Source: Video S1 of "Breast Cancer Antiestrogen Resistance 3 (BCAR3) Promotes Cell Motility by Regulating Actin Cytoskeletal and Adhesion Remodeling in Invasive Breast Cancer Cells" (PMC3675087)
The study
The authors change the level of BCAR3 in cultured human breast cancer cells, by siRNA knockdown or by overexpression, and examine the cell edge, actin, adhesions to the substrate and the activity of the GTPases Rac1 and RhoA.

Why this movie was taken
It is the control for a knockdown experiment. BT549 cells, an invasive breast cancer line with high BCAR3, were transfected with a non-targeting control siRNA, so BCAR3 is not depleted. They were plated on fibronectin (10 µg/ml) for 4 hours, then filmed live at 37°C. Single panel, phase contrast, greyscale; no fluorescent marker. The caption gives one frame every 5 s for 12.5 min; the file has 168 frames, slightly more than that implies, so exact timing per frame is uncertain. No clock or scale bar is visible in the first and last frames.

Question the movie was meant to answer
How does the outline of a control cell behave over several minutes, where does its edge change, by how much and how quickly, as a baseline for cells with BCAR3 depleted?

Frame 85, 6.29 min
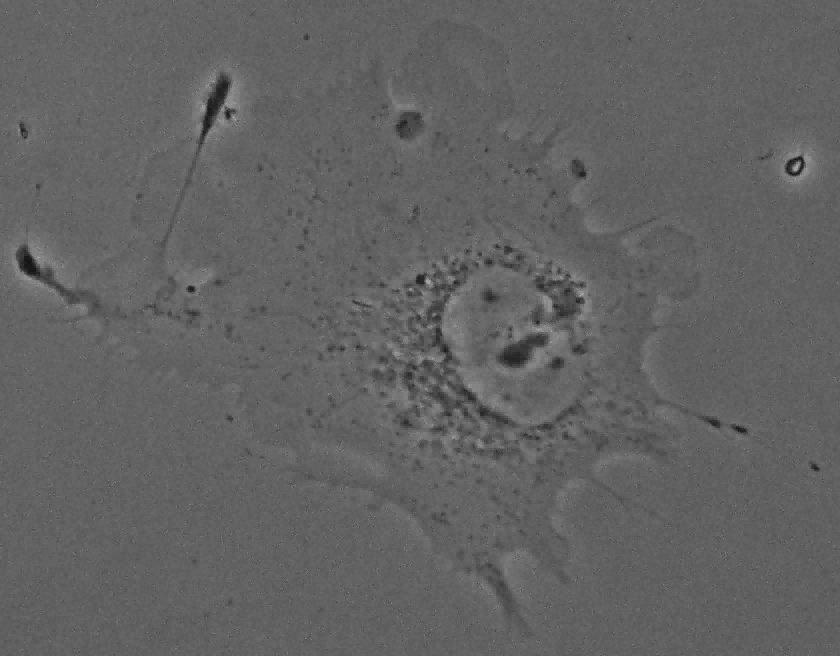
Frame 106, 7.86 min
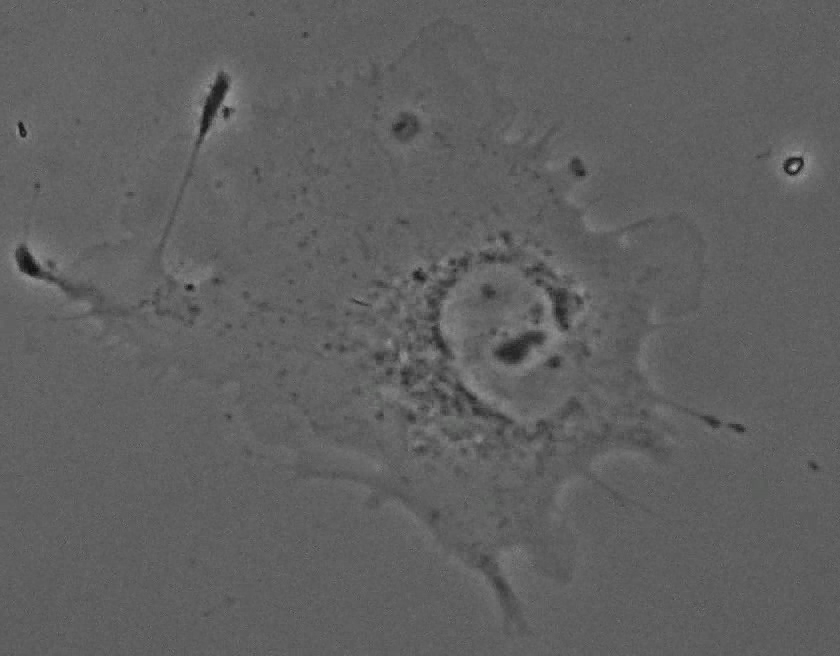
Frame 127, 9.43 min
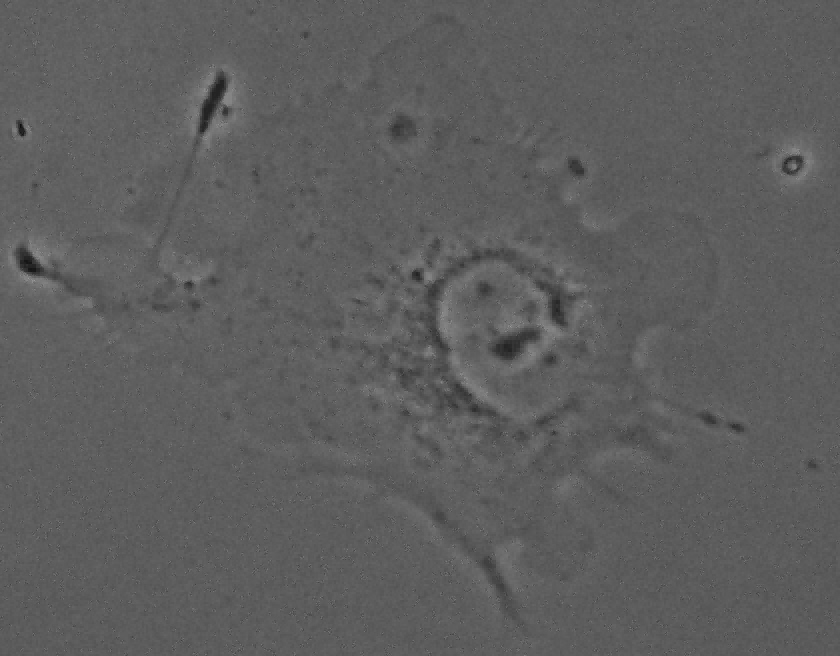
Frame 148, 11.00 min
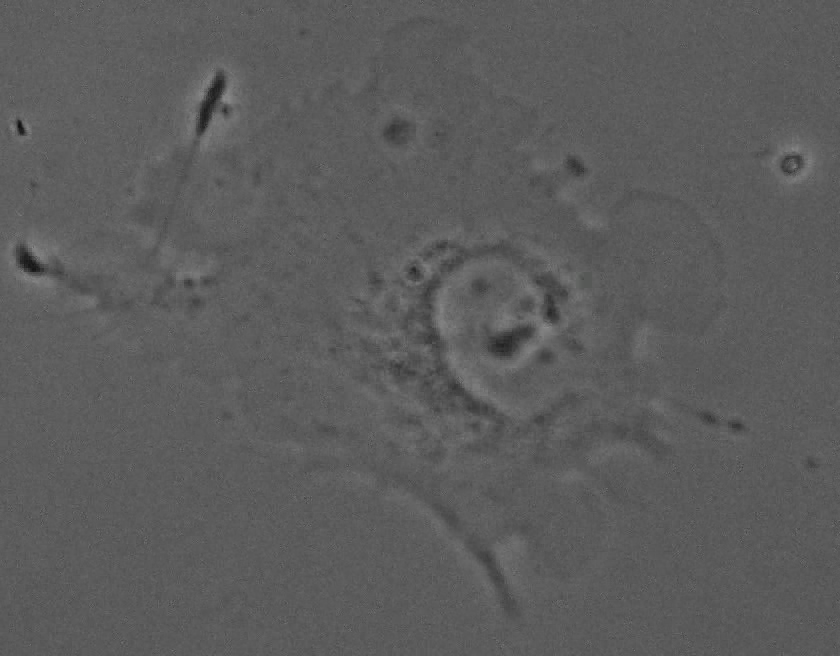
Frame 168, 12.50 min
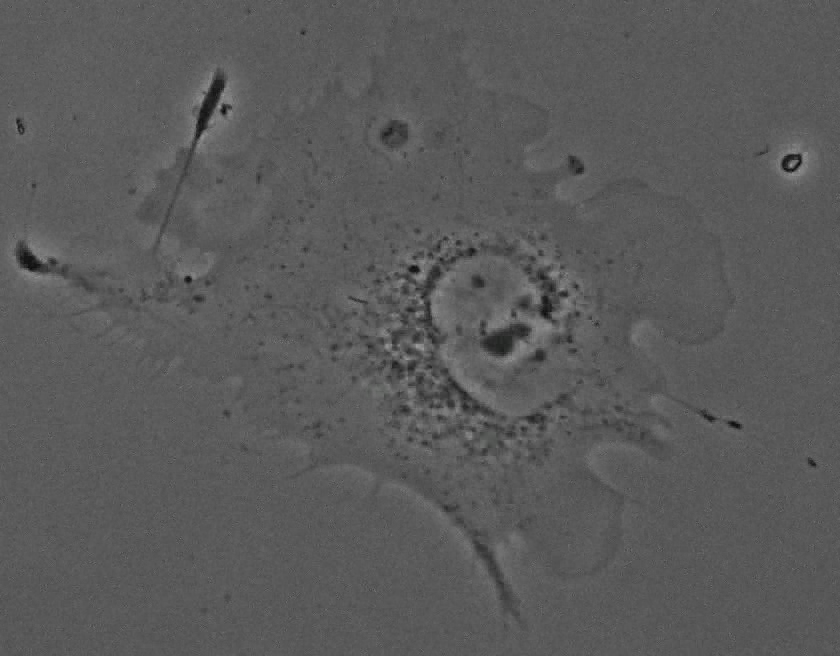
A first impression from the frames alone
The nucleus appears to develop a waist, with indentations on opposite flanks at the level of the main nucleolus. Seen: a pale cleft lies on the nuclear-side flank at the end of the elongated nucleolus, and the upper nuclear outline curves inward there more strongly from about 5 min. From about 8-8.5 min a shallow dent appears on the opposite flank at nearly the same level, and it is still there in the sharply focused last frame. The notes treated the notch as isolated; its alignment with the cleft is new. Known: actin or intermediate-filament bundles and nuclear-envelope folds can groove nuclei, and envelope folds can lie close to nucleoli. Inference: one band crossing the nucleus, or a fold through its weakest plane, could make both dents as the anchored cell changes its tension. An old groove made clearer by focus or a slight nuclear tilt is the main alternative.

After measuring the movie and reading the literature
One nucleus dents opposite an older cleft
In one filmed breast cancer cell, the smooth left side of the nucleus dented inward over a few minutes, opposite a cleft that was already present on the right, so the nucleus ended up with a waist.

First, what could not be tested: there is one focal plane, no marker and no second control nucleus. The cause is therefore open, and every claim below concerns 1 of 1 nucleus.

The question was whether this nucleus gains a waist, or whether changing focus makes an old shape look new. The answer differs by side.

The left flank, facing the broad lamella, does change. Its flattest stretch is not concave in frames 1-45 (sagitta -0.2 to +0.6 px). It becomes concave from about frame 67 and reaches about -3 px by 81-88. Focus drifts and is reset, but frames of equal sharpness differ as a real change requires: 3-9 and 22-29 have no dent, 81-88 and 165-168 do. The reader's refutation test, early matched frames with the same two dents, is not met. The dent appears earlier than stated, at 5-6.5 min.

The dent is not simple. The neighbouring flank also flattens by 3.5-7 px, against 11 px at the notch, and the edge at notch level moves in, out and in again. Depth eases after frame 125, and the concavity lies higher on the flank at the end, after a jump in blurred frames.

The right cleft is older: it is visible in the first frame, at a depth similar to that at the end. Whether it also tightened is undecided, because the edge at one level moved 4-8 px inward in mid-movie while other levels changed less.

Inside, two landmark spacings hold, while a third dips for a time; the main nucleolus becomes shorter and thicker. Some axes turn by 4-6 degrees around the time of the dent, others only later, so a small roll or tilt remains possible.

Relative to one particle, the nucleus moves left and up, towards granule-rich cytoplasm where the dent forms. I favour local resistance there with envelope folding, at about even odds. This is inference. A single band across the nucleus is less likely, since no continuous line is seen and the cleft came first, but it is not excluded.

The single depleted cell in Video S2 is lobed from the start, and one fixed control cell in Fig 3A looks notched. Irregular nuclei thus occur in these cultures, but these two examples give no frequency and no link to BCAR3. The paper does not discuss nuclear shape, and Fig 1 traces only the cell edge. Dynamic folds and indentations of living nuclei are known. What remains is one timed, unlabelled example of a known behaviour.

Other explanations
1) One band or continuous fold making both dents (about 27%). FOR: they end roughly opposite each other at the main nucleolus; the right edge at dy=0 moved 4-8 px in during frames 94-134, so some joint tightening is possible; N2-N4, spanning the cleft, dipped at 72-88; a few dark dots lie between left notch and nucleolus in 165-168. AGAINST: the cleft came first; cleft depth at the end is within its early range; no continuous line above background texture (profile SD 4.1 at the end, 7.0 at the start).

2) Tilt, rolling or rotation exposing an old groove (about 17%). FOR: the nucleolar axis turned 6 degrees by frames 84-88 and N1-N2 turned 4 by 88, about when the dent formed; the nucleolus changed aspect ratio. AGAINST: N1-nucleolus and N1-N4 spacings hold within 1-3%, and N1-N4 turned only 1.7 degrees by frame 88. Tilt in depth cannot be tested in one focal plane.

3) Focus or halo artefact (about 4%). FOR: strong focus drift with resets, and first flattening appears near the reset at 66-71. AGAINST: three focus-matched comparisons.

4) Granules overlapping the outline (about 2%). AGAINST: the dent persists for over 80 frames, blurred or sharp.

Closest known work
Nearest opened: PMC13650492 (opened in part): wrinkles (inward envelope folds) in living MCF10A nuclei are dynamic and reversible and are explained by excess envelope area. Same: folds come and go in living interphase nuclei. Differs: lamin B1 label, neighbour compression or rounding. Left as new: only that one solitary, spread BT549 nucleus shows an outline dent in phase contrast opposite an existing cleft.
PMC4377574 (opened in part): invadopodia indent nuclei by 400-500 nm in live A375 and in MDA-231 cells; differs: ventral pits, not outline notches.
PMC10076026 (opened in part): invagination defined by negative outline curvature, raised when actomyosin is inhibited and dependent on microtubules; differs: MSCs, drugs or soft gel.
PMC4678118 (opened in part): excess actin bundles deform nuclei via LINC; cites Versaevel 2014 (not opened).
PMC9376816 (abstract opening only): nuclei pass slender external obstacles with local invaginations.
PMC5527285 (abstract opening only): actomyosin drives cancer nuclear dysmorphia.

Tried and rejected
A closed polar trace of the whole nucleus failed on the faint lower right edge, so right-flank depths are weak. Chord depth gave outliers from mistraces (9.9 px in frames 94-98) and was replaced by the left-arc trace of a check, which uses frames 1-29 as a loose prior. N5 tracking jumped and was dropped. The left rod could not be tracked (0.10-0.17); one right-hand particle (0.64-0.92) served as reference. S2 correlation was confounded by focus. The band search found only scattered dots. An earlier version of this report said that the dent was strictly local, that the notch slid smoothly, that the right cleft hardly moved and that rotation came only later; my own numbers do not support these, and they are withdrawn.

